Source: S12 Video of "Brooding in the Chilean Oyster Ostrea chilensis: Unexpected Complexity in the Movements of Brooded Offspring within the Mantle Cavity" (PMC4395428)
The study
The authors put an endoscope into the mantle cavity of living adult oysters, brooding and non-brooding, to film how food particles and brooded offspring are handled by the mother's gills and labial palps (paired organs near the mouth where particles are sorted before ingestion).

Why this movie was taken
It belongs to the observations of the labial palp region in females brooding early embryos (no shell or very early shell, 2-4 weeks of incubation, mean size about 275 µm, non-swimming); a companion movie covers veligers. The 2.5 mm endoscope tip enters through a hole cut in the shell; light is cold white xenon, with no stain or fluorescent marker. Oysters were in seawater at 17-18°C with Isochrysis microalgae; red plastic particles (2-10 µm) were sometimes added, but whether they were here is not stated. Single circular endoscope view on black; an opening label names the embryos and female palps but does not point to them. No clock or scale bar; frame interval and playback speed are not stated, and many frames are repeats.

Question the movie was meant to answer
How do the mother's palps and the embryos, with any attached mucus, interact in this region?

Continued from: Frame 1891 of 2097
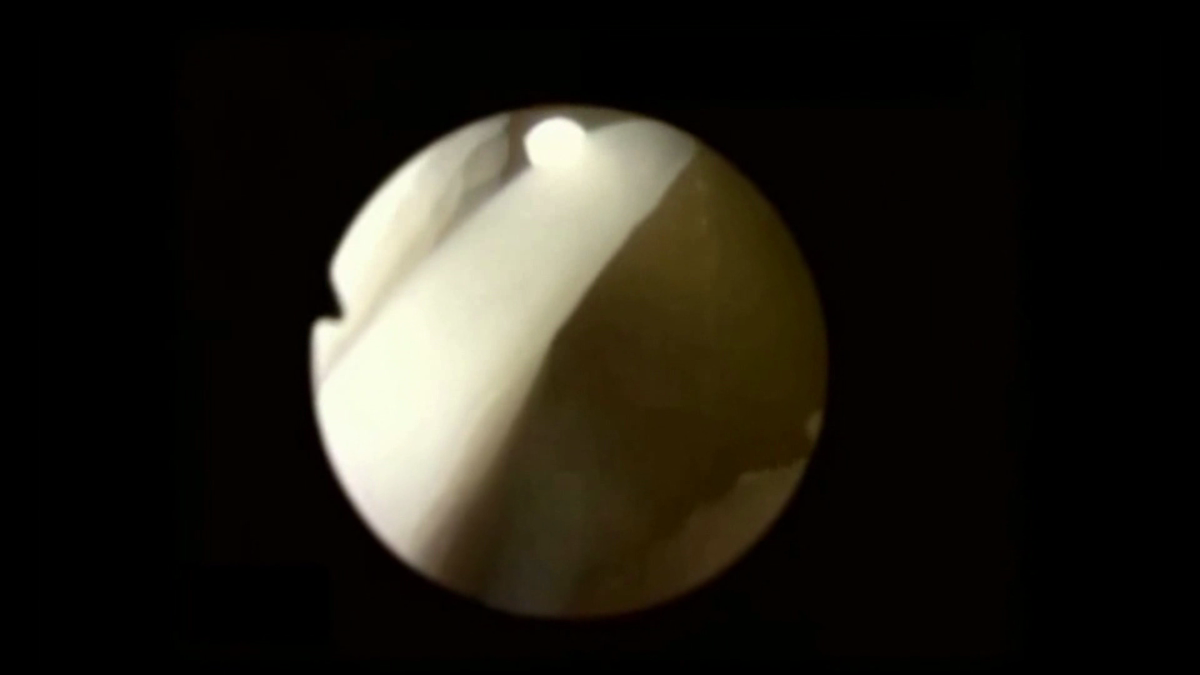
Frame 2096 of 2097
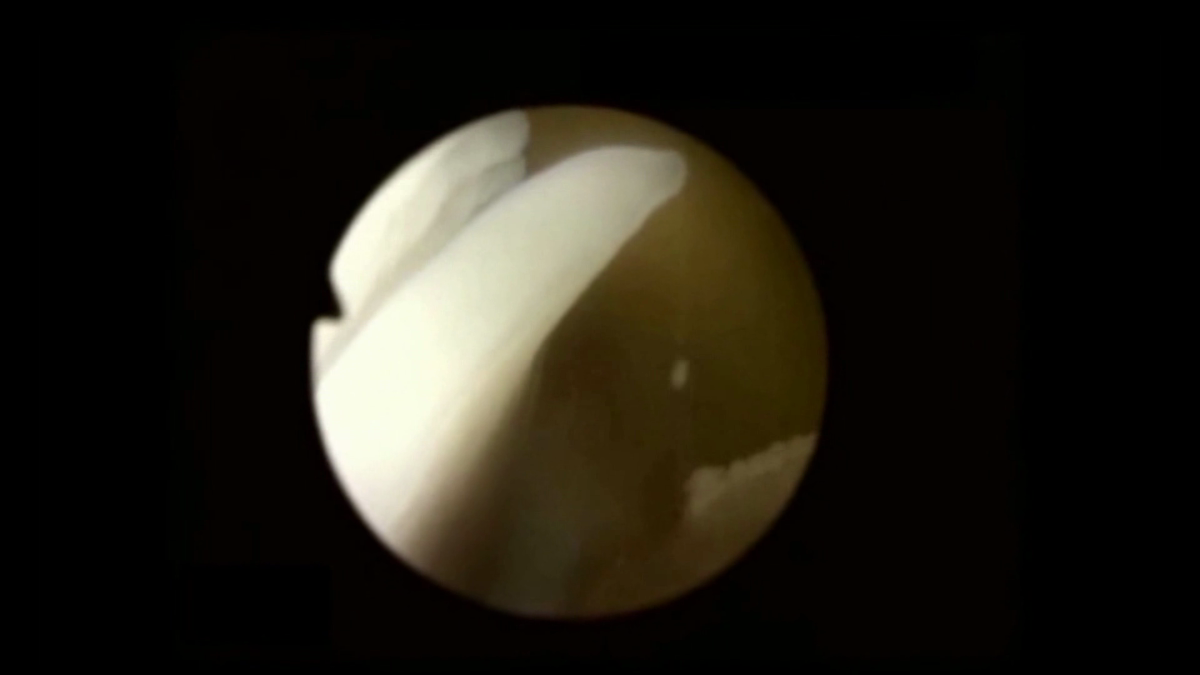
The mother's palps take back the solitary embryo. It slides baseward along the nearer palp's cleft-side margin, sinks until only a rounded cap shows, and is then hidden. This turns the recirculation suggested earlier into an observed return to the cleft, probably by local current and then palp cilia, though its later fate is unseen.

The nearer palp then slowly curls its tip while the farther palp's scalloped margin shifts back into view, fitting muscular adjustment, with some movement of the view likely because the lobed mass also shifts. That mass now shows a fine, regular row of scallops, so my earlier lean toward clumped embryos looks doubtful; a gill margin, perhaps with embryos along it, is at least as likely.

From beside it, a small oval body, probably another embryo, creeps and then moves faster tipward through open water, with a tiny speck just ahead of it. It travels along nearly the same line as the earlier specks, which fits one steady current or a fine mucus string too faint to resolve. This is opposite to the outward, baseward stream seen in the earlier shot, so embryos near the lobed mass can be carried back toward the palp tips. No body emerges from behind the nearer palp while the cleft is empty. The movie supports repeated uptake and discharge of embryos around the palps; mucus removal is never visible.

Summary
The mother's paired labial palps repeatedly draw non-swimming embryos into the cleft between them, probably using cilia on their ridged inner faces while muscle adjusts the grip, and small bodies leave behind the nearer palp. Times are frame numbers, since there is no clock. The palps begin closed (31-46), then bend and part (71-385). A single embryo travels tipward along the seam and sinks out of sight by 381. After a probable cut near 389, a file follows the same route by 586. Small bodies then begin to emerge from behind the nearer palp's outer edge and move outward (from 665), in bursts until about 1785. Parting palps expose inner ridges (817-861). After another cut (865), a bulky clump arrives by 981, loosens, and is reduced to a row sinking beneath the nearer palp's margin (1036-1391). Another clump repeats this cycle (1391-1651), while the row's front stays near one station and embryos sometimes rise again. After a further cut (1805), a solitary embryo rounds the nearer tip and re-enters the cleft (1806-1941).

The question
The movie answers partly. It clearly shows the palps taking up embryos, singly (217-381), in files (391-861) and from clumps (865-1801). Clumps loosen during handling, but some loosen before entering the cleft, and a dense mass re-forms (1746-1801), so the palps cannot be credited with all the separation. Release has good but indirect support: dozens of small bodies emerge behind the nearer palp singly or a few at a time and move away. None does so before 665, though free embryos drift past, or while the cleft looks empty after 1806. No embryo is followed through the palps, larger embryos also reach that water by crossing in front, and one outside embryo returns to the cleft. Mucus is only hinted at, by one probable thread on an embryo (869-897) and specks rising in line (1841-1889). No stripping is seen, so "cleaning" remains the authors' interpretation. Without a non-brooding comparison, brood-specific behaviour cannot be judged.

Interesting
1. Embryos stall below the palp tips and can rise again (957-981, 1709-1749). The palps may have a holding zone where cilia roll embryos or muscle regulates passage. I am fairly sure of the stalling and unsure of the mechanism. High-speed, close-focus endoscopy of marked embryos could reveal rotation, with ciliary and muscle inhibitors tested separately on excised palps.

2. Small bodies leave behind the nearer palp, yet an embryo outside the palps returns around the tip into the cleft (1806-1941). Embryos may be handled repeatedly; in another bivalve, cilia on the palps' outer face return material for re-sorting (PMC9745791). I am confident of the departures and of this one return, but not that they form one loop. Individually tagged embryos, dye-traced currents and a second endoscope behind the palp would test it.

3. A tiny speck slides steadily down the farther palp toward its base (1805-1833), opposite to most embryo traffic. The palp may carry small particles and embryos on separate tracts, allowing the mother to feed while brooding. I am fairly confident that it is a moving particle, but one speck cannot show a separate tract. Supplying fluorescent algae, and embryo-sized beads alongside embryos, would test whether size sets the route.

